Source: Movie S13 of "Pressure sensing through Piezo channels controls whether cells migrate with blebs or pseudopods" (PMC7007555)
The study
The authors use a "cell squasher" to press on Dictyostelium amoebae migrating under a thin agarose overlay on glass, and ask how moving cells detect and respond to mechanical load.

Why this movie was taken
It compares, in the same field, parent cells (Ax2) and mutant cells lacking the only Piezo stretch-operated channel (pzoA-, strain HM1812). The two strains carry differently coloured fluorescent F-actin reporters (red or green) and were mixed. The available text does not say which colour is which strain. A load of 400 Pa is applied during the film; labels read "No load" and "Load applied". Most experiments in the paper use cells chemotaxing to cyclic AMP; this is not stated specifically for this movie. The printed clock runs from 00:00:00 to 00:03:28, apparently h:min:s, so about 2 s per frame over 104 frames. Scale bar 15 µm.

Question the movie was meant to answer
How do the shape, projections (blebs or pseudopods) and F-actin of cells of each colour compare before and after load is applied?

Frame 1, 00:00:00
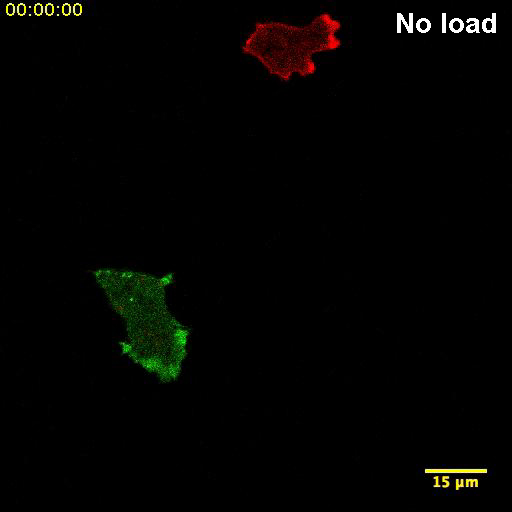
Two Dictyostelium amoebae, each carrying a different F-actin reporter and so one from each strain, are crawling in the thin space between glass and agarose. Which is Ax2 and which is pzoA- can't be told from the available information, so I will call them the larger and the smaller cell. In such cells, Arp2/3-driven actin polymerisation pushes out pseudopods, while myosin II contracts the cortex and raises internal pressure. In other work, when pressure or load is high, membrane tears away from the cortex and bulges as a rounded bleb, initially bare of F-actin, before a new cortex forms beneath it. Piezo, a stretch-opened cation channel, is a candidate sensor linking load to this switch, probably through calcium entry; the 400 Pa load will test whether cells need it.

Before load, both cells appear to rely on actin-driven protrusion. The larger cell, about 35 µm long, concentrates F-actin along one broad, ragged end and in small lateral projections, with a narrower tail-like corner opposite. The smaller cell, about 26 µm long, has F-actin-rich knobs at one end and a thin cortical rim elsewhere. Neither shows a clear actin-poor, rounded bulge, although one frame could miss a short-lived bleb. The direction of travel is only inferred from this polarity.

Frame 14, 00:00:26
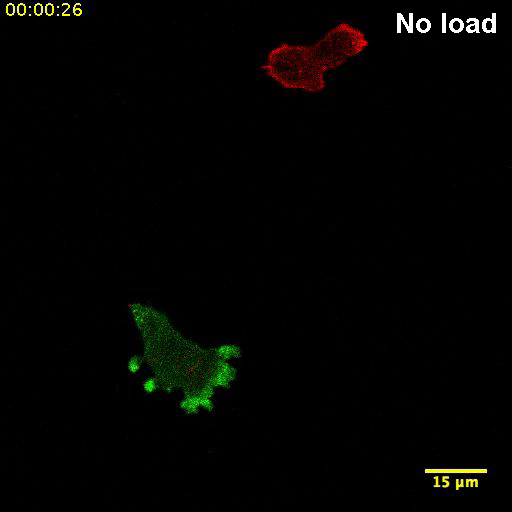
Without load, both cells advance with F-actin-filled protrusions, which confirms that the actin-rich ends noted earlier are the fronts. Arp2/3-driven polymerisation probably pushes these outward while myosin II draws in the rear.

In the larger cell, the broad front splits into several F-actin-dense lobes, the projection near the tail is resorbed, and the rear narrows as it follows. Two projections along its flank stay in place as the body moves away, each ending in an F-actin-rich knob. One looks almost isolated by 20–24 s, but a faint link to the body remains, so it is probably anchored to the glass or agarose by a thin, F-actin-poor neck; the other stays visibly attached.

The smaller cell invests in one of two competing fronts: its leading arm lengthens, while the side projection loses its bright F-actin by about 22 s. The arm now ends in a smooth lobe with an F-actin rim, so a bleb that has already rebuilt its cortex can't be excluded. Both cells shift together in the first 4 s, probably through field movement; after that the larger cell's centre moves about 9 µm in 22 s and the smaller cell's about 3 µm in a different direction, so this part is real crawling.

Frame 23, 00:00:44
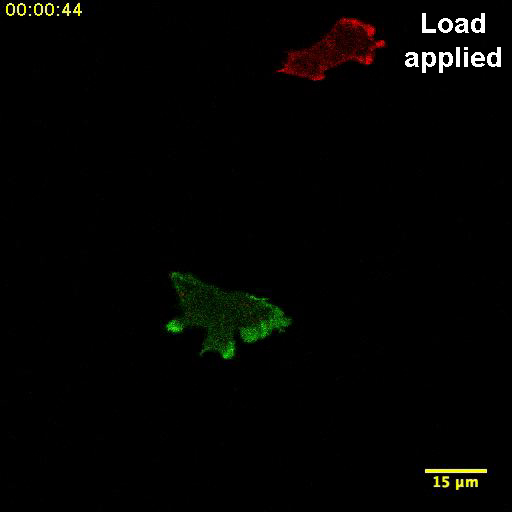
Until about 42 s both cells keep crawling on actin-driven protrusions, and load has only just arrived, so any response is at its very start. In the larger cell, F-actin concentrates in one advancing lobe while the rest of the former front splits off as a two-footed side projection. One flank knob is resorbed and the other sits on a visible stalk, so both were attached projections. The smaller cell's smooth tip sprouts F-actin-rich knobs, favouring pseudopods over blebs there.

Between 42 and 44 s the larger cell jumps about 16 µm, its tail, stalked knob and side projection moving together, while the smaller cell barely moves. That is far too fast for crawling, and the two cells were displaced in the same staggered way in the first 4 s, so the field most likely moved partway through the scan, perhaps as the load was lowered. The smaller cell's rear narrows only in this last frame, so distortion is likelier than contraction. Neither cell shows a clear actin-poor bleb yet.

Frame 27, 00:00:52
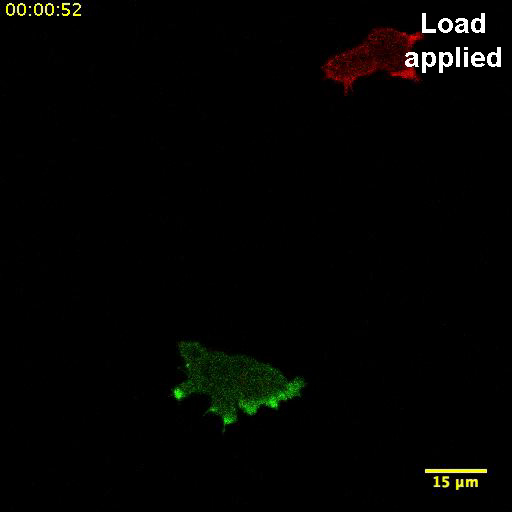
In the first seconds under load, both cells still hold on to actin-driven protrusions, and neither has clearly switched to blebbing. The larger cell gathers F-actin into a thinner, scalloped leading strip, while its two-footed side projection narrows and pulls thin spikes, probably retraction fibres or filopodia. Its rear knob becomes more compact, and the flank opposite these feet loses its F-actin rim and rounds outward. That smooth flank could reflect rising internal pressure, but it lacks the sudden local bulge of a bleb, and the cell's footprint stays near 400 µm², so it has not visibly spread under the load.

The smaller cell leaves view almost entirely at 46–48 s, so a brief bleb then would be missed. On return it has exchanged its front knobs for two F-actin-rich corner projections, partly hidden by the label, and its pointed tail is blunt, with a spike nearby.

Each cell has made nearly the same jump, the smaller one a frame later, as expected if the whole field moved partway through a scan. Any Piezo-dependent difference is not yet evident.

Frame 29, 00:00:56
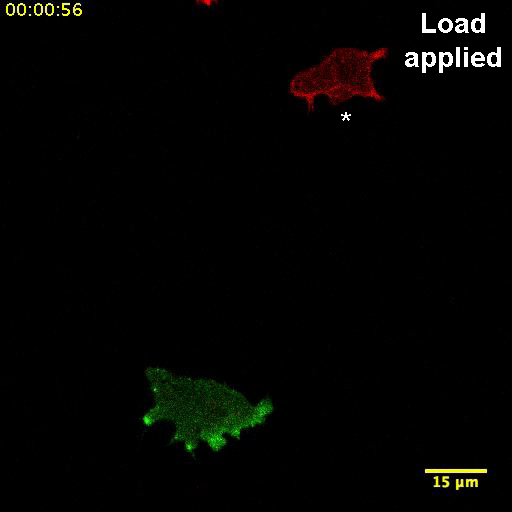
The smaller cell now makes its first convincing bleb, about 12 s or more after load arrived. At 54 s its flank between the tail spike and a front corner was still mostly concave. By 56 s a rounded, dim bulge several micrometres wide fills that gap, with a line of F-actin left across its base (the authors' asterisk marks the spot). The line is probably the old cortex, from which the membrane has torn away under fluid pressure. In other Dictyostelium work, blebs favour concave edges, where membrane tension pulls outward. The faint outer edge suggests that a new cortex is only starting to form. The cell still keeps its F-actin-rich corner projections.

The larger cell stays with actin-filled protrusions: one frontal lobe broadens while a neighbouring foot shrinks. Its smooth rear has not bulged, which weakens the earlier suggestion of rising pressure there.

The cells now differ, but one bleb in one cell, with strain unknown, cannot establish a role for Piezo. The shared displacement is again field movement, which brings another cell with the smaller cell's reporter into view.

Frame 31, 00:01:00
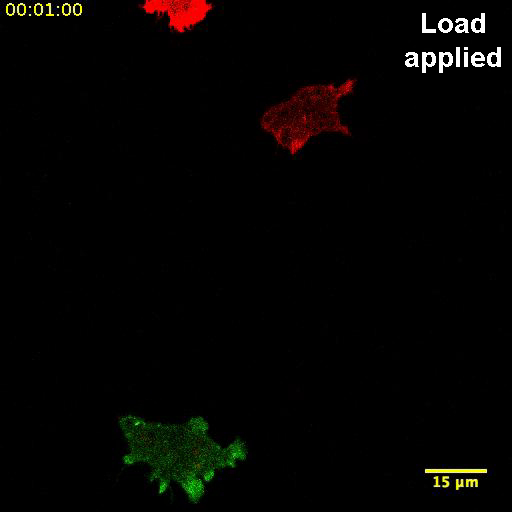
The smaller cell is turning its bleb into a cortex-backed part of its body. By 58 s the bulge has spread tailward along the flank to the spike, so pressure has probably peeled membrane from the neighbouring cortex or raised a second bleb there. By 60 s this region ends in a pointed, F-actin-rich tip, while the old cortex line at its base has largely broken up. Rebuilding within about 4 s fits other Dictyostelium blebs, whose old cortex disappears within a few seconds as a new one assembles under the membrane [PMC5051935]. The F-actin-rich front corners persist.

The larger cell instead grows a new knob from its smooth flank, while the adjoining edge flattens and draws in. The knob is F-actin-filled at 60 s and has no cortical line across its base, so it is probably a pseudopod, although a bleb quickly refilled with actin is possible. The cell is regaining the many-lobed outline it already had before load. The third cell's signal is too saturated to judge its F-actin.

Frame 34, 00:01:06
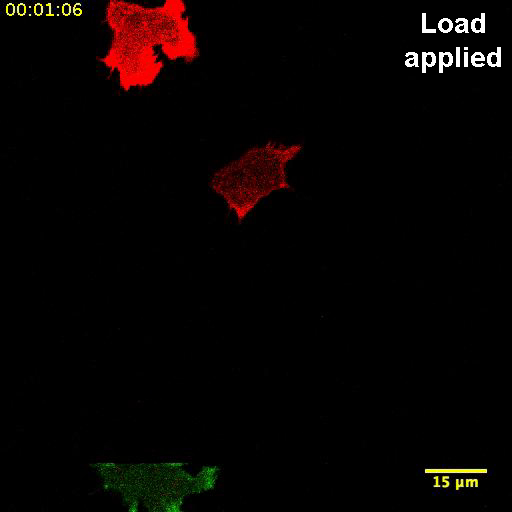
The smaller cell finishes absorbing its bleb and settles into an angular shape, with no new bleb visible. By 62 s the remaining cortical lines inside its rebuilt flank are gone and F-actin gathers at the pointed tip, where fine spikes persist to 66 s. These may be retraction fibres or filopodia. One front corner shortens while the other stays F-actin-rich and grows spikes beside its base. The straight to concave edges between corners suggest a contractile cortex pulling against adhesions, so this cell's blebbing is so far episodic.

In the larger cell, the new knob stays F-actin-filled through 64 s without a cortical line at its base, which strengthens the pseudopod reading. Its straight upper edge at 66 s comes from field movement during the scan, not flattening.

The third cell shows ragged, spiky lobes around a dimmer interior, probably actin-driven, though saturation could hide a small bleb. Cells with the same reporter therefore differ in shape, and strain alone cannot explain each cell's behaviour.

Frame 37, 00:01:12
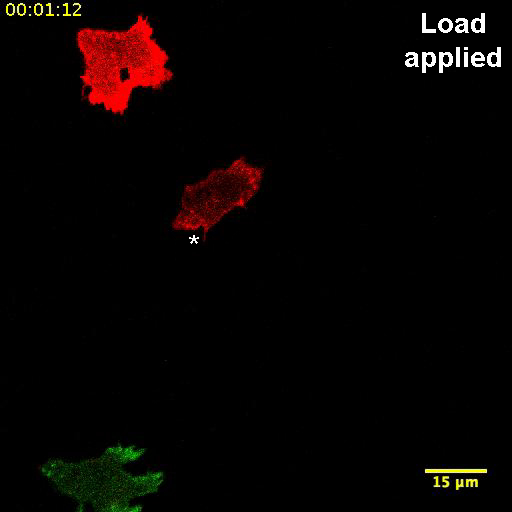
The smaller cell blebs again, about 12 s after its first bleb. By 68 s a small rounded bulge has appeared on the concave edge beside its pointed tip, and by 70 s, where the authors place another asterisk, it is a broader lobe with F-actin along its rim and arcs inside, probably remnants of detached cortex. By 72 s it is an angular, actin-backed projection. This repeats the earlier cycle of sudden bulging and rapid cortex rebuilding, again at a concave edge where membrane tension would help pull outward. The concave gap between the front corners also fills, and at 70 s has an outer rim and a separate inner F-actin line. That suggests another bleb, although a spreading pseudopod is possible.

The larger cell instead extends two F-actin-filled prongs with ragged tips and an open cleft between them. No clear bleb appears in the part in view, but up to half of the cell now lies outside the field. In the third cell, neighbouring lobes close around their cleft, leaving a dark gap; whether their membranes fuse is not resolved. The difference persists, but strain identity remains unknown.

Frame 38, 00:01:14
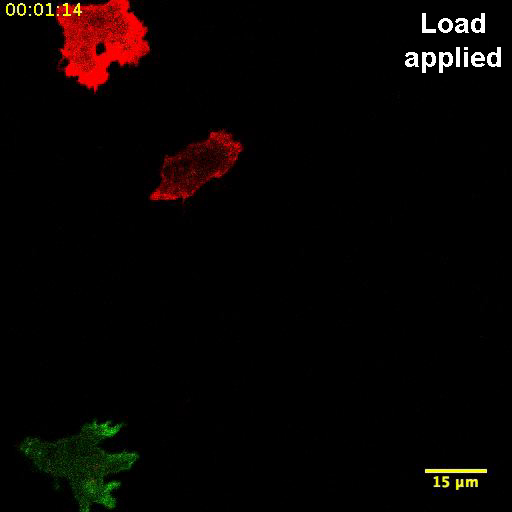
The smaller cell consolidates its second round of blebbing rather than making another clear bleb. F-actin has concentrated in the tail-side tip that bulged earlier, forming a bright band along its straight outer edge. This fits rapid cortex rebuilding, probably followed by myosin-driven tightening. On the flank above the tip, a small dim pocket lies between the outer rim and a fainter inner F-actin line. It could be a small bleb over old cortex, but the outline has hardly moved, so a vacuole or residual cortical arc is also possible. One front corner broadens into an F-actin-filled knob, suggesting that actin-driven protrusion continues alongside blebbing.

The larger cell keeps its F-actin-rich prongs. Field movement brings a further forked projection fully into view, so it need not be new growth; no clear bleb appears. The third cell retains its internal gap, so the closure of its lobes is not yet complete.

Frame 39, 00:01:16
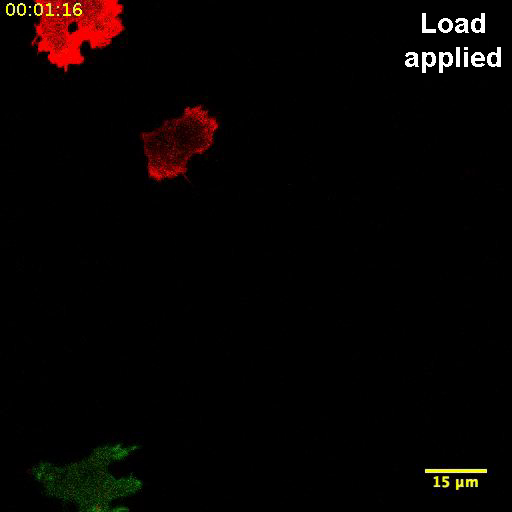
The smaller cell is probably holding its shape and tightening its rebuilt cortex rather than blebbing again. Its tail-side tip seems to snap in by about 5 µm, but the spike beside it shifts and tilts the same way. Field movement during the scan has therefore probably sheared this end, so I would not read the change as a myosin-driven retraction. The sharp F-actin band along the tail edge has become broader and more diffuse, which could be cortical actin turnover. The flank pocket and its inner line are now hard to separate from the dim interior, without a rounded bulge outside them; this favours a fading cortical remnant over a growing bleb. The front knobs stay F-actin-rich.

The larger cell keeps its actin-filled prongs, the middle one broader and blunter with no separate cortex line at its base, so a pseudopod still fits better than a bleb. The third cell's gap persists, so its lobes have still not sealed.

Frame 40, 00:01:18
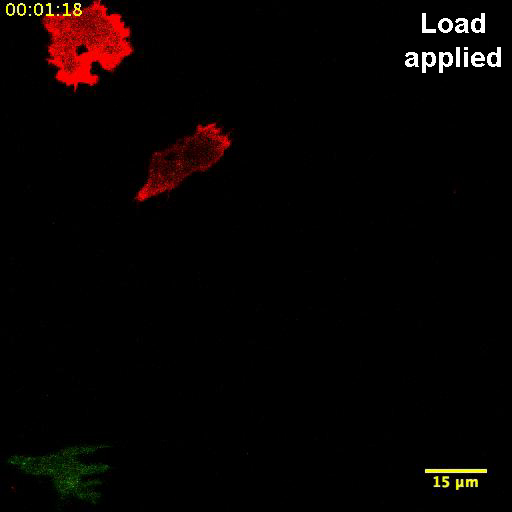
The smaller cell keeps its F-actin-rich front and rebuilt tail, and makes no clear new bleb. Its abrupt elongation into a spindle with a pointed tail is probably not active extension: the tip and its neighbouring spike move together and stay about the same distance apart. As the third cell and the smaller cell's front shift one way, this tail and the larger cell shift the other, as expected if the field moved during the scan. This supports the earlier reading that the apparent tail snap was distortion. A small dim oval is again distinct beneath the flank's F-actin rim, which weakens the idea that the pocket was fading; without an outward bulge, a vacuole or enclosed cortical gap is more likely than a growing bleb.

The larger cell keeps its F-actin-containing prongs, but scan distortion probably makes them look slender and crowded. Its additional lower prongs have entered the view and need not be new. The third cell's internal gap remains unsealed.

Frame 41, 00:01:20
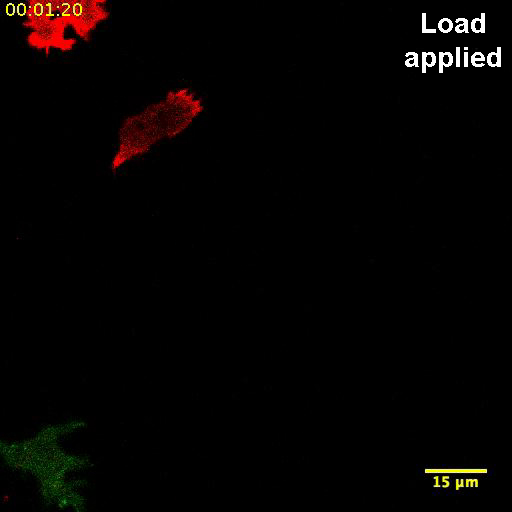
The smaller cell keeps its polarised form, with F-actin-rich knobs at the front and a dense, tapered tail, and makes no clear new bleb. Most of the displacement is shared by all three cells and is field movement. The larger cell's crowded prongs reopen into a broad fan, which supports the earlier view that scan distortion had squeezed them. The smaller cell's spindle remains about 30 µm long with a pointed tail, but its apparent length has swung between about 25 and 32 µm since 76 s as the field jumped. Myosin II may be narrowing the rear, yet distortion alone could give much of this shape. A fine thread trails from the tail tip, probably a retraction fibre.

The dim pocket shrinks and lies deeper below the flank, whose corner rounds slightly without an actin-poor bulge. This fits a closing cortical gap or a small vacuole better than a growing bleb.

The larger cell's prongs remain actin-containing, with bright spots in the lowest one and no cortical lines across their bases, so pseudopods remain likely. The third cell's internal gap is out of view, but a second cleft between its lobes is open at its edge.

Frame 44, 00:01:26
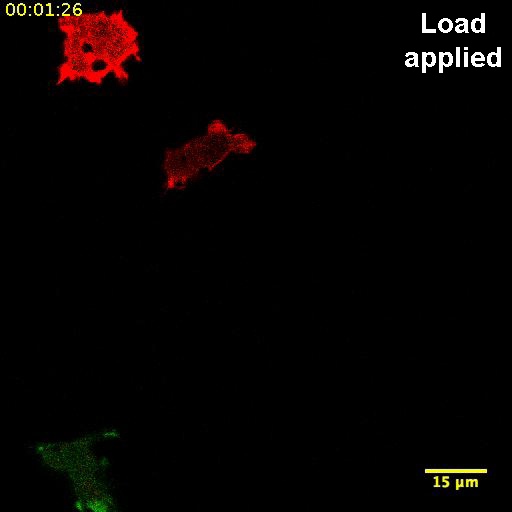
The smaller cell splits its single ragged front into two rounded, F-actin-rich lobes. One corner begins to project by 84 s, and by 86 s both lobes stand apart with a cleft between them. F-actin fills them, which fits competing pseudopods, but their smooth outlines also allow blebs that refilled with actin between frames. A thin F-actin line along the flank near one lobe's base is probably cortex. The tail is now blunt with one bright spot and a trailing thread; the taper was lost within a few seconds, amid continuing scan distortion, which favours distortion over myosin-driven narrowing as its cause.

The larger cell resorbs its middle prong to a small knob over several frames, thins another to an F-actin-tipped arm, and concentrates F-actin in its lowest lobe, suggesting one front is winning. It shows no clear bleb in the part within the field.

In the third cell, the cleft that was open to the outside at 80 s is bridged by 82 s, leaving a second dark gap below the original one, both ringed by F-actin-rich lobes. Such bridging fits neighbouring pseudopods meeting around unfilled space, and makes a vacuole unlikely for the newer gap.

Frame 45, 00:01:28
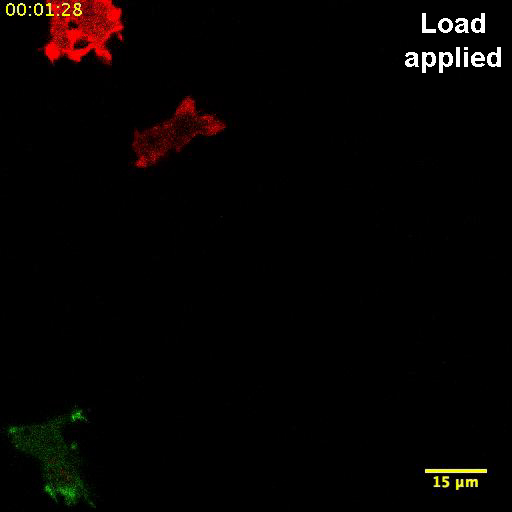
The smaller cell is keeping both its fronts and reshaping them with actin rather than making a clear new bleb. Its two front lobes change from rounded to pointed within 2 s while staying F-actin-rich throughout. This could be continued pseudopod growth, or a newly rebuilt cortex tightening around former blebs, so the origin of the lobes remains open. The thin F-actin line along the flank is gone and a small corner marks that edge, probably through cortical turnover. At the tail, a small dark pocket enclosed by a faint rim at 86 s is now filled, which fits either a tiny bleb or a closing cleft.

The larger cell strengthens F-actin at the tip of its upper arm, so the lowest lobe is not yet the only active front, as I had suggested. Its spiky lower end has come into view through field movement. The third cell's newer, larger gap narrows beside a bright F-actin strand, as expected of a cleft being filled in by the surrounding lobes.

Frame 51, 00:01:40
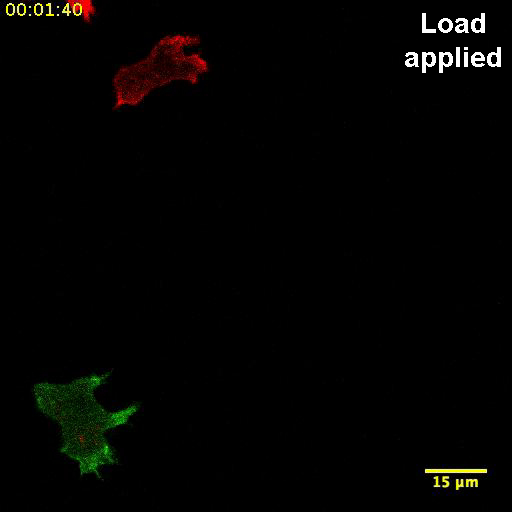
The larger cell revives the front it had nearly abandoned. The small middle knob on its flank starts to lengthen at about 92-94 s, and by 100 s it is an F-actin-filled pseudopod roughly 8 µm long. It has no separate cortex line or actin-poor cap, so Arp2/3-driven polymerisation is the likely motor. The upper arm thickens, then tapers to a spike, while the lowest lobe stays F-actin-rich and spiky. My earlier suggestion that the lowest lobe was winning now looks wrong: the fronts still compete under load.

The smaller cell keeps both front lobes; the upper one bends forward, leaving a narrow cleft. At 92 s a thin dim slit lies between its flank's outer rim and an inner F-actin line, possibly a shallow bleb that refilled within 2 s, although a cortical fold would look similar. Its blunt tail narrows to an F-actin-rich point with a fine thread, a gradual change through 98-100 s that fits rear contraction. The third cell has mostly left view through field movement.

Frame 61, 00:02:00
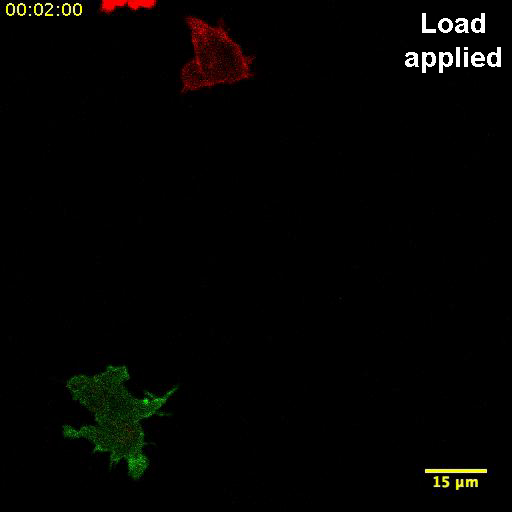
The smaller cell blebs again and gives up its elongated, two-lobed form. Its upper front lobe sharpens to a point by about 110 s. At 112 s a dim, rounded bulge about 6 µm wide lies over the concave flank behind that point, with a patch of F-actin left across its base; the authors' asterisk marks it. By 114–116 s the bulge is a broad, F-actin-containing lobe, so its cortex was rebuilt within about 4 s, as after the earlier blebs. By 120 s the lobe has drawn in to a spike, probably by cortical contraction, and the cell is a triangle about 18 µm across. A strong, straight F-actin line now runs down its concave side and on across the base of a rounded lobe near the tail, as detached or folded cortex would.

The larger cell keeps redistributing actin among pseudopods. A small knob on its opposite flank lengthens over about 16 s into an F-actin-containing arm roughly 8 µm long, too gradual for a bleb. The upper arm withdraws its spike, condenses into an F-actin-rich knob, then broadens. The middle pseudopod, revived earlier, now thins and frays into fine spikes, so its recovery was brief. F-actin persists at the lower lobe, so no front has won.

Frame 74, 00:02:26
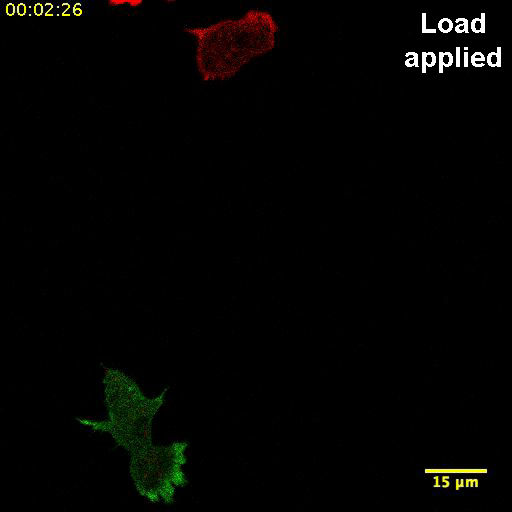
The larger cell finally commits to one front. Its lowest lobe grows steadily into a broad, scalloped sheet with a dense F-actin band along its outer edge from about 128 s. Growth over some 20 s with F-actin at the edge throughout fits Arp2/3-driven polymerisation, not a bleb, although the region behind the band is dim. Meanwhile the upper lobes merge into a tapering, F-actin-poor end, and the two side arms thin to spikes, suggesting rear contraction against lingering adhesions. So my rejection of the lowest lobe as the winning front was premature.

The smaller cell blebs twice more. Between 120 and 122 s the concave notch between its upper spike and the tail lobe fills with a dim bulge, leaving the former edge as a bright F-actin line inside; the line fades by about 126–128 s as the new outline gains its own rim. The cell then extends a ragged, F-actin-rich knob at the opposite corner, probably a pseudopod, while its former upper point narrows to a thread. At 144 s the concave edge behind that knob fills within one frame over crossing F-actin lines, and by 146 s dense F-actin backs the site. The authors' asterisks mark both events. Pseudopods and blebs thus alternate in this cell.

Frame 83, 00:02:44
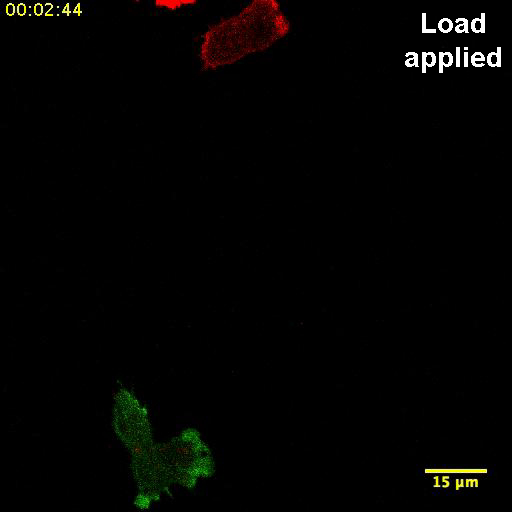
The larger cell is now moving decisively behind its committed front: it pulls in its rear while F-actin-rich protrusions advance. Its centre moves about 6 µm in 18 s, while the smaller cell moves about 3 µm in a different direction, so this is mostly real crawling. One side arm, still long at 148 s, is a stub by 152 s; the other thins to a curved spike, then goes. Myosin II probably draws the rear in as adhesions release. The front also splits, with most F-actin in a broad, knobbly lobe to one side and the rest in a small knob, with fine spikes between them. Small dark gaps behind the lobe's rim are probably clefts between knobs, though vacuoles are possible.

The smaller cell loses its trailing spike and keeps an F-actin-rich front, part of it beyond the field edge. At 148 s a thin F-actin line still crosses beneath its newest knob, where it last blebbed. The larger cell dims at 150 s and the smaller cell one frame later, and blur persists for several seconds. A change of focus is likelier than actin disassembly; it could hide a brief bleb and make the arm's loss look faster than it was.

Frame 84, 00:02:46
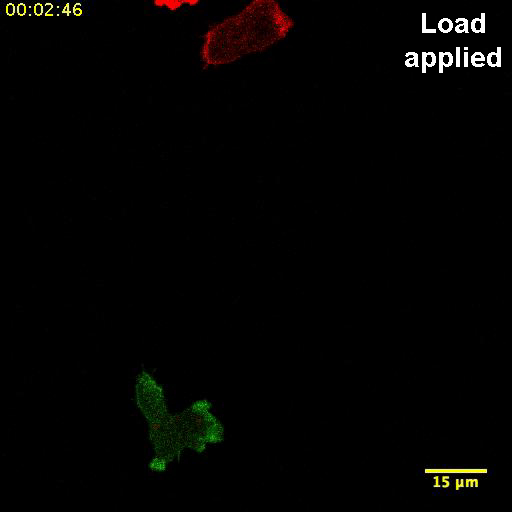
The larger cell keeps its committed, actin-driven front rather than suddenly contracting or changing direction. It seems to jump roughly 8 µm and to lose a quarter of its area in 2 s, but body, front lobe, knob and tapered end all shrink by the same proportion, about 14% in length, and its F-actin is no brighter. Contraction would not reduce every part so evenly. The smaller cell, scanned earlier in the frame, keeps its size, so the magnification of the recording probably dropped partway through this scan. The scale bar was not redrawn, so if it fitted the earlier frames it now makes lengths about 14% too short. F-actin stays concentrated in the broad knobbly lobe and the separate small knob, with a fine spike persisting between them. One dark gap behind the lobe's rim is less distinct, which fits a closing cleft. No clear bleb appears.

The smaller cell's ragged rear now has a smoother, more continuous F-actin rim. Cortical tightening by myosin II would fit, but so would better focus. Its leading corner stays F-actin-rich and edges forward slightly.

